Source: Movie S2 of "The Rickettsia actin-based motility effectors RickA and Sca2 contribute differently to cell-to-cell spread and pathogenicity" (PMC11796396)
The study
R. parkeri is a bacterium that lives inside host cells and has two surface proteins, RickA and Sca2, each of which can drive actin-based motility. The authors film transposon mutants lacking one of them in cultured human lung epithelial A549 cells.

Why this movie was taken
It belongs to the experiment on sca2::Tn bacteria, which can use only RickA for motility. Magenta is the host plasma membrane (TagRFP-t-farnesyl), gray/white is filamentous actin (LifeAct-3xTagBFP), and cyan is bacteria (GFPuv). It is a single merged view from a spinning disc confocal (60x objective, 33°C). In this experiment imaging began about 5-10 min after infection, with one image every 20 s. The shown frames have no clock or scale bar, so exact times and scale are unknown; many file frames are repeats. A yellow outlined arrowhead is drawn in the first frame; the paper text available does not define it for this movie.

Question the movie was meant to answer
What does a bacterium with only RickA-driven motility do at the host cell membrane over time, and how do membrane and actin look around it?

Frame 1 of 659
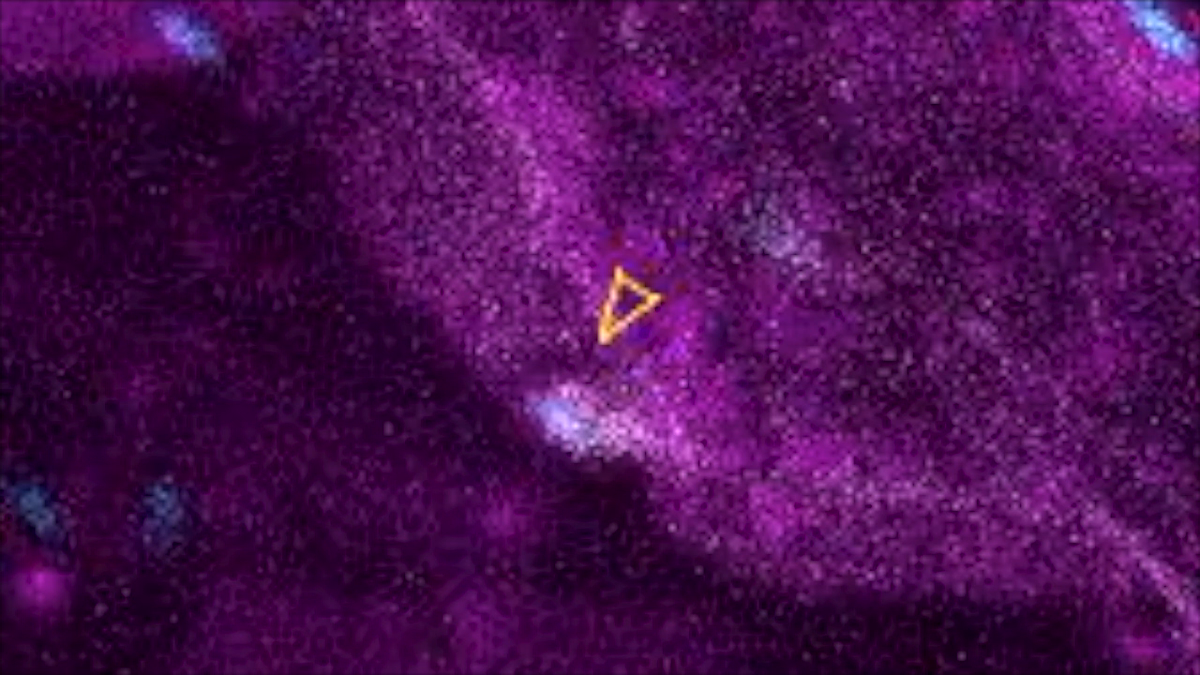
A549 cells are being invaded by *R. parkeri*, which enters by inducing uptake, escapes its vacuole and then polymerizes host actin in the cytosol. Other work shows that it does this in two ways. RickA mimics host nucleation-promoting factors and activates the Arp2/3 complex, giving branched networks and slow, meandering movement early in infection. Sca2 acts like a formin and builds the long, unbranched tails of later, more directed movement. With sca2 disrupted, any tail here should depend on RickA and Arp2/3, so the movie can test whether that push is enough to deform the plasma membrane, or whether the bacterium stalls or turns back.

At the start, the bacterium near the arrowhead sits at the margin of a thinly spread host cell. LifeAct is enriched over it and along a short, diffuse patch running from one end along the cell edge, so host filaments have gathered around it. That patch could be a young RickA tail, but it could also be actin from the entry site or the host's own cortical actin; only movement can separate these. The farnesyl-labelled membrane shows no clear protrusion around the bacterium, and a single merged plane cannot prove that it is already cytosolic. Other bacteria nearby lack an obvious tail.

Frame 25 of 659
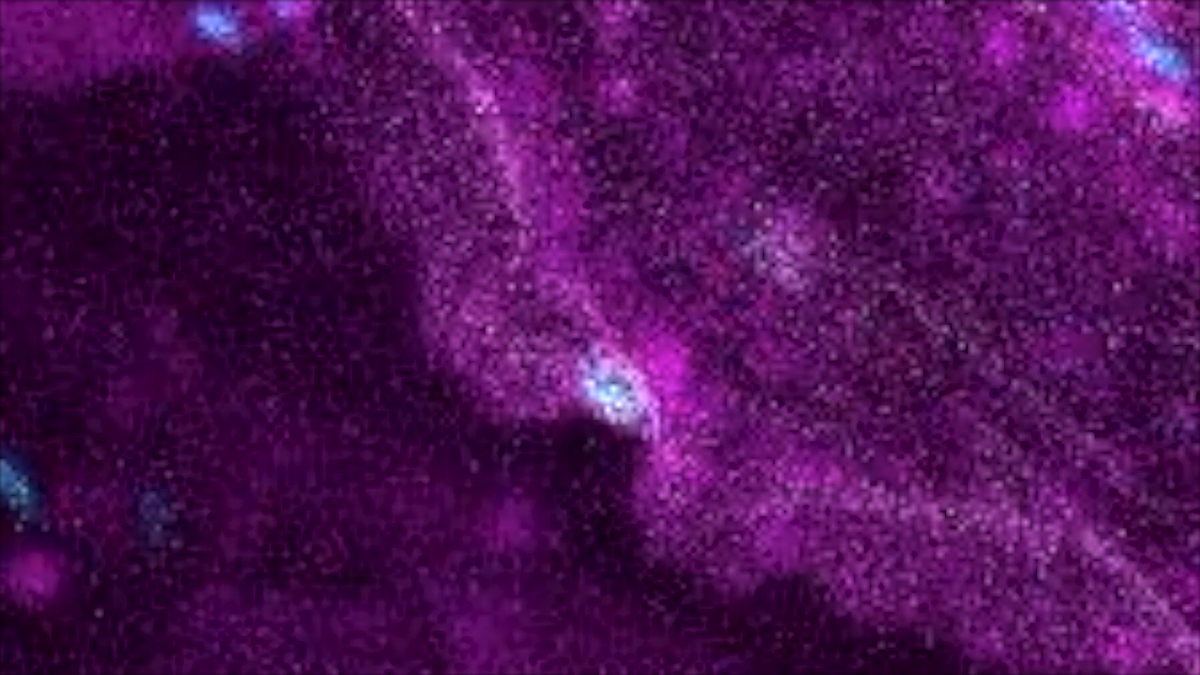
The bacterium is carried inward with the retracting cell margin rather than driving outward. It shifts toward the cell interior, the thin lamella beside it draws back, and the edge next to it becomes a sharper notch, while the margin farther along advances slightly. Because it moves toward the side where the LifeAct patch lay, that patch now looks unlikely to be a propulsive tail, which should trail behind. LifeAct instead hugs the bacterium, continuous with a cortical actin bundle that has sharpened along the lamella and meets it.

Myosin contraction and retrograde actin flow in the host probably account for much of this displacement, though late uptake, with Arp2/3-built actin around the entry site, would look similar. Farnesyl-labelled membrane has become concentrated against the bacterium's inward side, perhaps a fold, ruffle or vesicle. No tail or bacterium-tipped protrusion is visible, so RickA-driven motility has not yet been shown here.

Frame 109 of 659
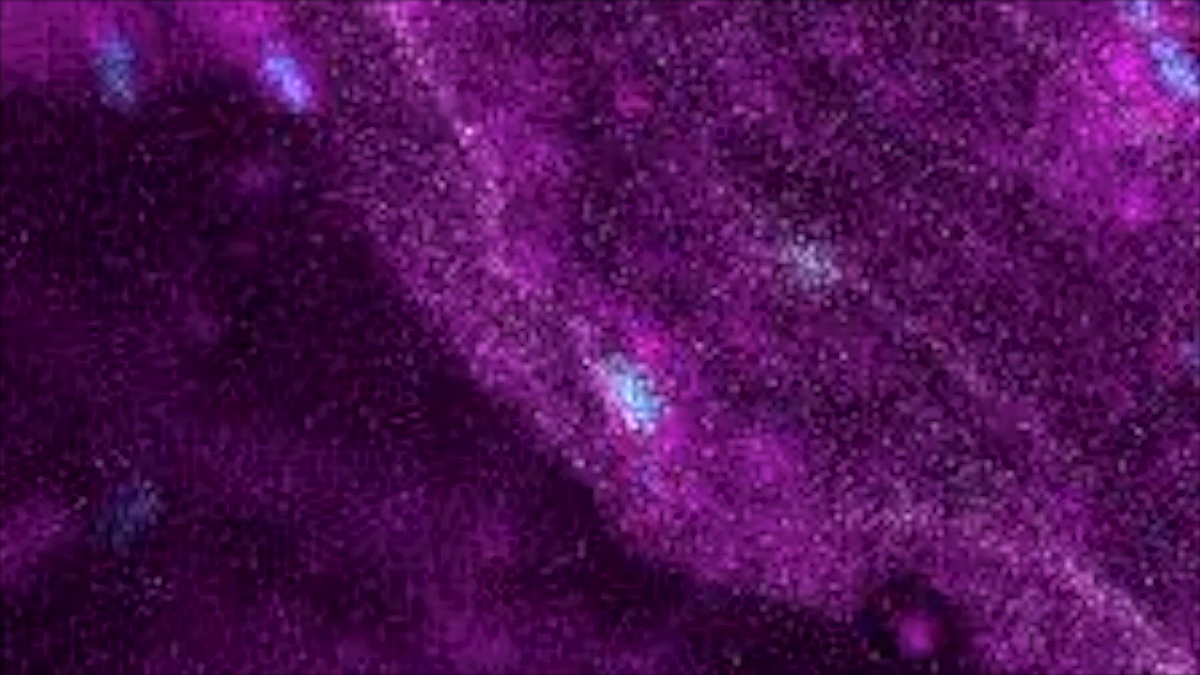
The host cell extends its lamella around an almost stationary bacterium. The notch beside it becomes shallower and then fills in, so the bacterium ends up behind a smoother margin although it has barely moved inward. Host Arp2/3-driven protrusion, perhaps with membrane tension evening out the edge, is the likeliest cause. The earlier retraction was therefore local and temporary.

LifeAct still overlaps the bacterium but is less distinct around its rim and forms no sustained tail. RickA may be inactive, or may be building actin without producing net thrust; cortical or entry-site actin could give the same signal. The farnesyl-rich patch stays on the bacterium's inward side, then narrows and dims, which fits a fold or entry compartment being remodelled. It does not demonstrate vacuole escape, and being behind the edge does not prove a cytosolic location.

Deeper in the cell, a diffuse LifeAct focus becomes more compact and gains GFPuv signal, probably a second bacterium coming into focus.

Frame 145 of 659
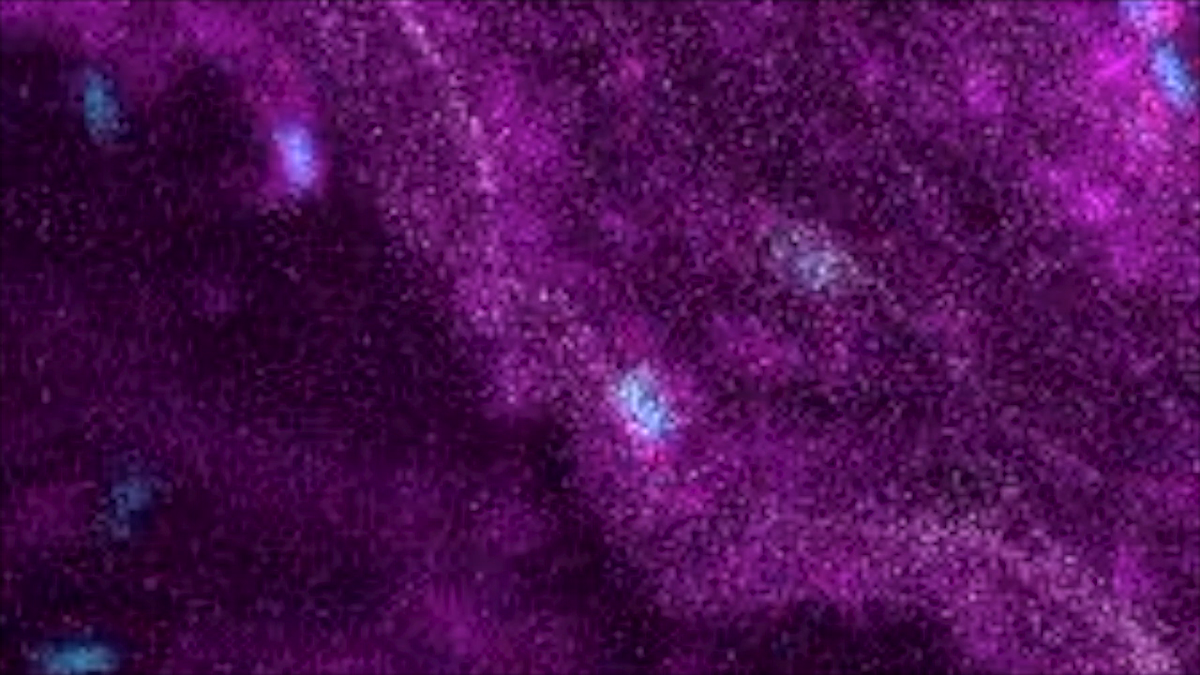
The lamella withdraws again beside the arrowheaded bacterium. The margin first becomes uneven, then a notch reopens next to the bacterium and the edge farther along becomes concave, so the previous extension was one phase of a protrusion-retraction cycle. Actomyosin contraction or weakened adhesion probably drives this, with the curved LifeAct bundle behind the edge a plausible contractile arc. The bacterium barely moves and grows no tail; farnesyl signal now borders it more on both sides, which fits close membrane wrapping or local folds, but not a protrusion.

A second bacterium, at a neighbouring margin, moves outward in steps while farnesyl-labelled membrane surrounds it and links it back to that margin. It could be pushing out a short protrusion, but no LifeAct tail is visible behind it, so a host ruffle carrying a surface-bound bacterium is equally possible. The deeper bacterium stays in place inside a broader, patchy LifeAct halo, suggesting surrounding actin without net propulsion.

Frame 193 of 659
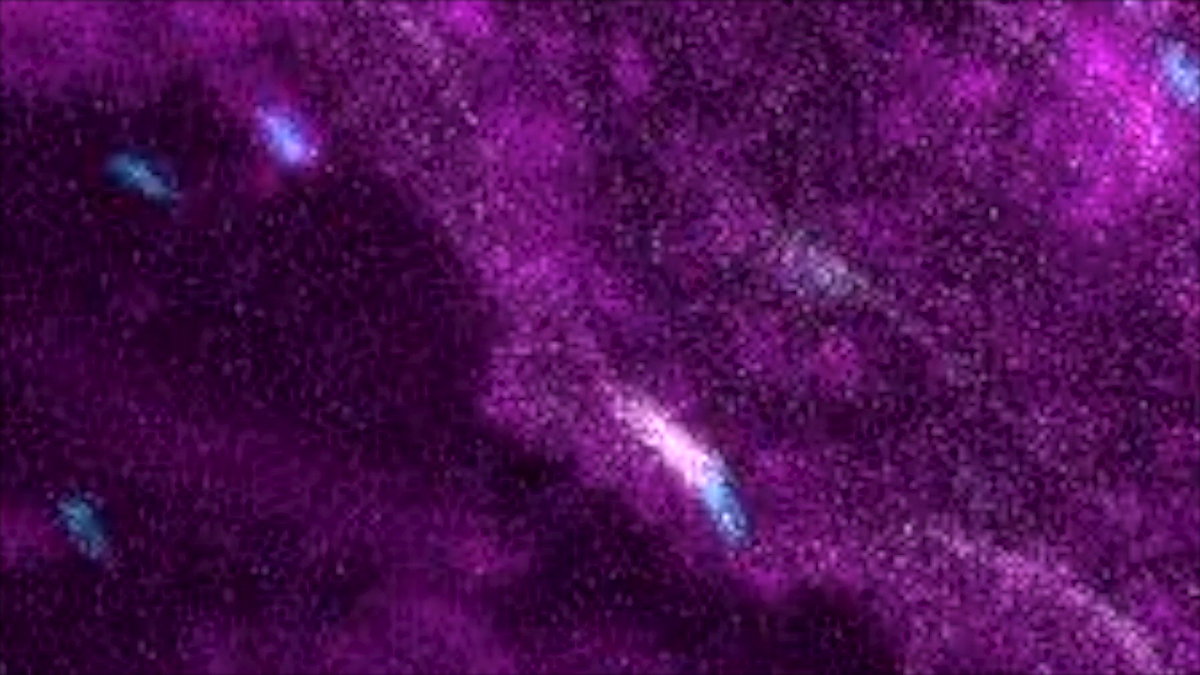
The arrowheaded bacterium switches abruptly from staying put to actin-based motility. It barely moves for most of the interval, while a thin LifeAct strand along the margin becomes visible up to its rear pole. Then, between two images 20 s apart, it advances about 1.4 body lengths, leaving a dense, slightly curved LifeAct tail over its former site, as expected if filaments stay behind while new ones assemble at the bacterial surface. Actin that had overlapped the whole bacterium is now concentrated behind one pole, suggesting symmetry breaking. This overturns my reading of it as non-propelled; with Sca2 disrupted, RickA acting through Arp2/3 is the likely driver.

The farnesyl rim fades before the run rather than with it. On the inner flank it has sunk to the level of the surrounding membrane by frame 169, two images before the new tail appears, although a spot at the leading pole lasts longer. Escape from a membrane compartment may have exposed RickA to cytosolic actin, but rupture is not visible, and the gradual fading does not by itself explain so sudden a start. The bacterium moves roughly along the cell edge, with no protrusion yet.

The membrane-associated neighbour has drifted slightly back toward its margin without a tail, weakening the protrusion idea.

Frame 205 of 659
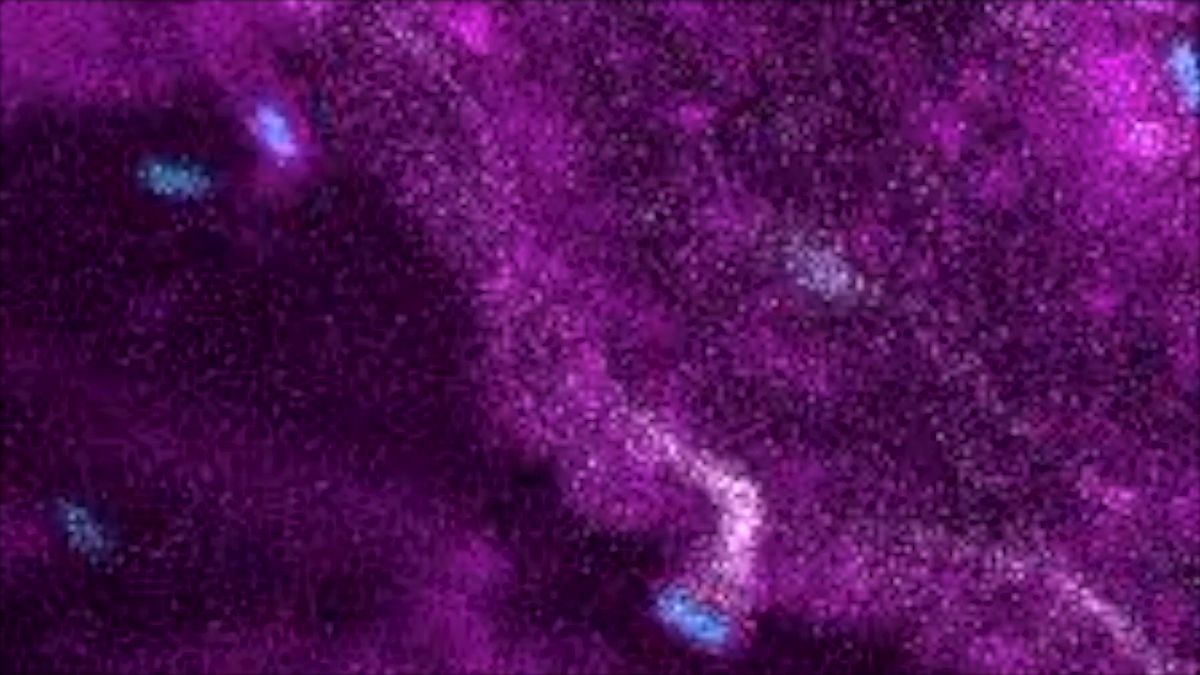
The arrowheaded bacterium keeps motoring on its actin tail and turns sharply from its course along the margin toward the cell edge. In one abrupt step it travels more than its own length, leaving a hooked LifeAct tail that bends near its former position and records the turn. The older tail segment is thinner and dimmer, probably because filaments there are disassembling while assembly continues at the bacterium. Such a meandering path fits RickA-driven, Arp2/3-branched actin, where uneven filament growth readily redirects thrust.

The bacterium now lies at or slightly beyond the lamella's previous margin, its long axis strongly angled to the newest part of the tail. Resistance from membrane or cortex may have rotated it, though asymmetric pushing alone could do so. This is its first possible push against the plasma membrane, but farnesyl signal does not yet outline a continuous sleeve around it, so a protrusion remains unproven. The deeper bacterium stays put without a tail, so motility is not synchronous.

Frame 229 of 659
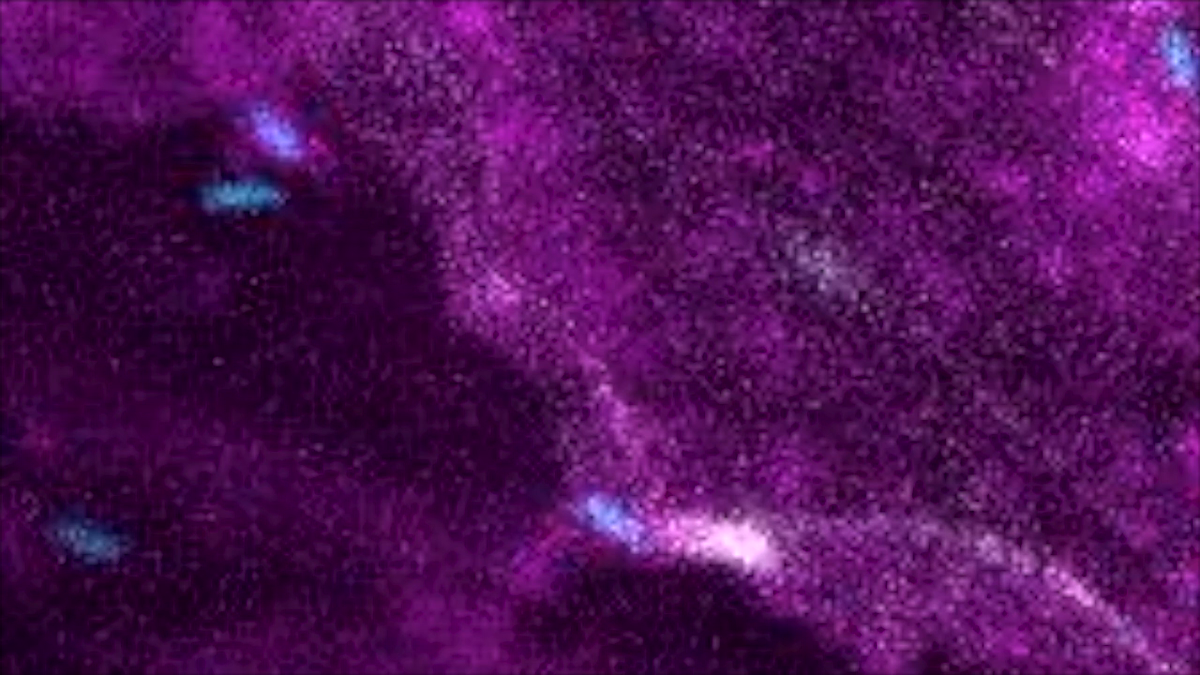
The bacterium does not break out into a long protrusion but is deflected and rebuilds its tail. It first stalls at the margin while the older, hooked LifeAct tail largely fades, so those filaments disassemble quickly, and new actin gathers along its inward side. It then moves more than its own length along the lamella, with a short, dense LifeAct tail behind one pole. With Sca2 disrupted, renewed RickA–Arp2/3 assembly is the likely source.

Propulsion is probably not the only force. The margin has retracted past the bacterium's former site, and the new tail lies inward of that site, so host contraction or recoiling membrane may have carried both back.

Farnesyl signal now overlaps the bacterium, and a faint membrane strand extends beyond its front. This could be a short protrusion beginning, but a retraction fibre or existing contact with the adjacent cell would look similar. The deeper bacterium still has no tail.

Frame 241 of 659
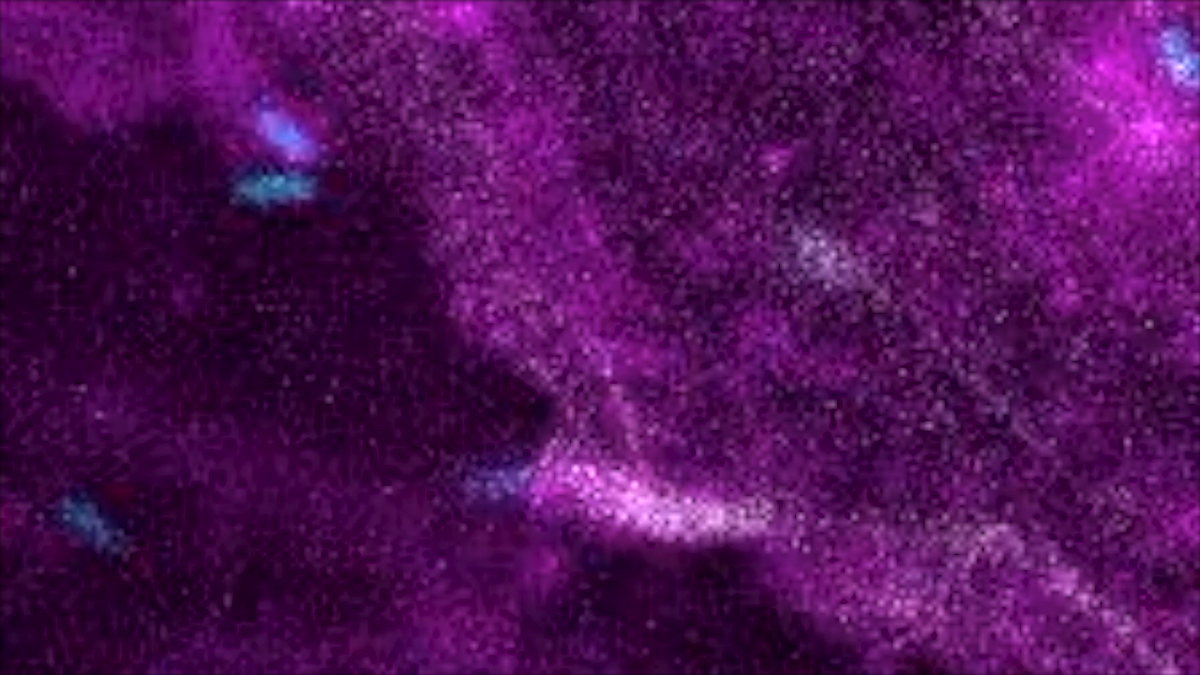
The bacterium now drives outward past the main lamella edge, the strongest sign so far that it is starting a plasma-membrane protrusion. In one abrupt step it advances about 1.4 body lengths, as fast as in its earlier runs, so passing the edge has not visibly slowed it. Its LifeAct tail lengthens by about half and stays attached to its rear pole, as expected if RickA–Arp2/3 keeps assembling branched actin at the surface. The tail as a whole dims by about a quarter and is faintest at its oldest end, so disassembly or spreading of filaments is probably thinning it.

Farnesyl-labelled membrane is enriched along the tail, especially just behind the bacterium, and the host margin is indented above this band. This fits membrane drawn out around the tail, although folded membrane or an existing contact with the adjacent cell could look similar. A complete sleeve around the bacterium is still not visible. Its weaker GFPuv signal suggests it is tilting or leaving the focal plane, which could hide its membrane cover. Nothing yet shows engulfment by a neighbour. The deeper bacterium remains tailless.

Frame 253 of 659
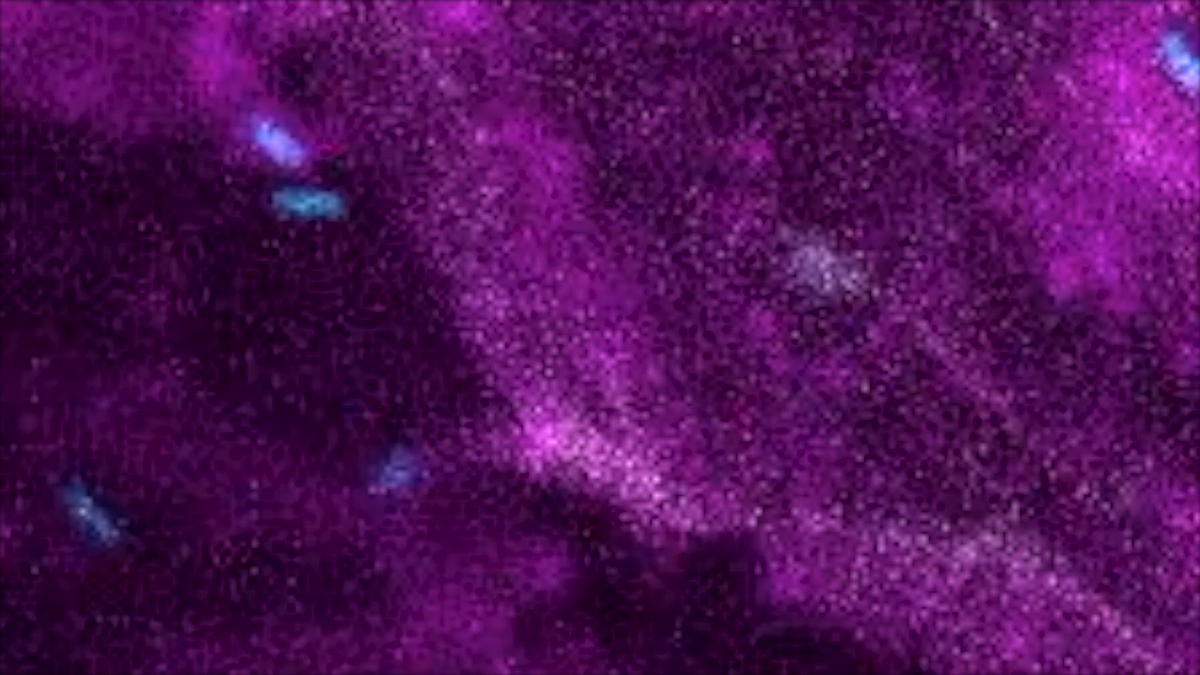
The bacterium advances again, by more than its own length, and now lies clear of the main lamella, but it no longer sits against a dense actin tail. The tail stays at the cell edge and dims markedly, leaving a gap behind the bacterium where LifeAct is no higher than background. RickA–Arp2/3 assembly has probably slowed or stopped at its surface while the older branched filaments disassemble. A thin tail above or below the focal plane could also explain the gap, since the bacterium looks shorter and faint, as if tilted.

Farnesyl signal concentrates where the old tail meets the margin, as if membrane were gathered at the base of a protrusion. Faint membrane also spans the gap toward the bacterium, but it is no brighter than the adjacent cell's membrane passing just beside it, so it cannot be assigned to a neck. Neither severing nor engulfment is shown. The notch beside the tail has opened into a smoother edge, consistent with membrane and cortex relaxing as the local push moves away.

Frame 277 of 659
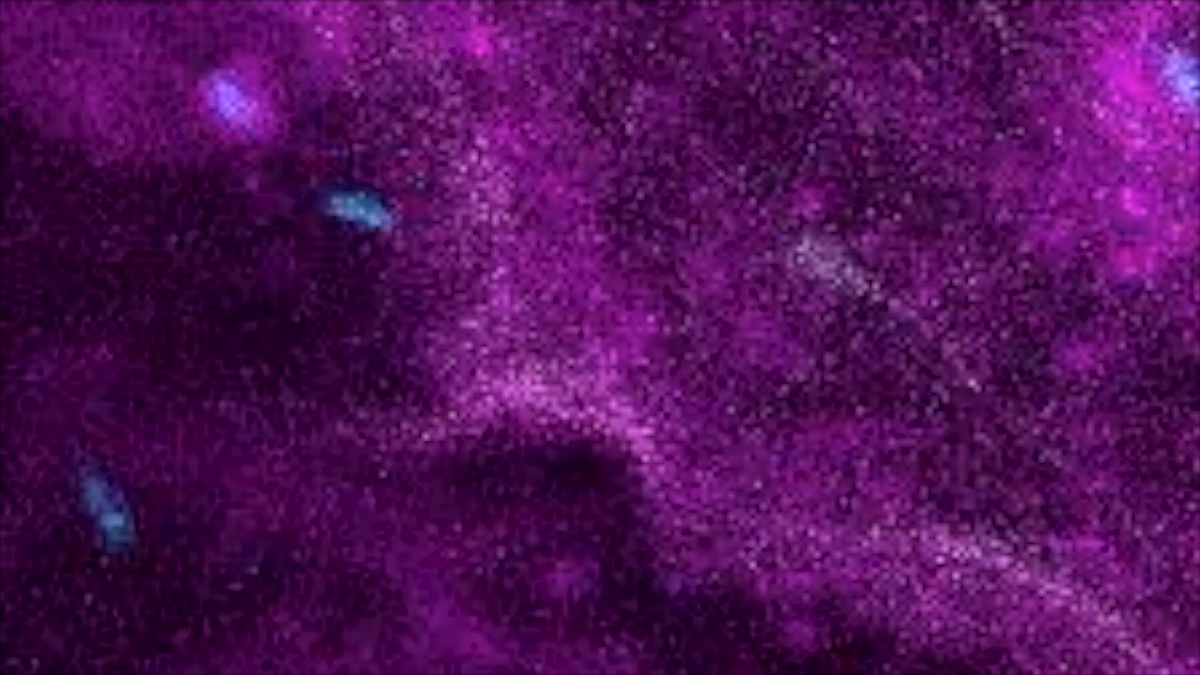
The motile bacterium leaves the imaged plane, but a thin actin-filled strand now ties its last position to the host edge, so its outward push probably persists as a tethered protrusion. Its GFPuv signal falls to background within one 20 s step, with no visible return into the lamella. A LifeAct strand then appears at the outer corner of the edge, between one and two body lengths long, reaching past where the bacterium was last seen. The gap behind it was LifeAct-poor before, so actin has either entered the stalk or come into focus. A retraction fibre left by the moving edge could look the same, and engulfment or release of the unseen bacterium is not excluded.

The host edge meanwhile remodels. The old tail's LifeAct loses its compact shape and merges into a broader band, then into an arc along a more concave margin. The bright farnesyl patch disperses, as expected if branched tail actin disassembles and the membrane fold at the base relaxes, though cortical contraction may shape the arc. The lamella creeps outward above it.

The membrane-associated neighbour withdraws farther into its margin, tailless, further favouring carriage by host membrane. The deeper bacterium stays put beside a long, thin LifeAct fibre.

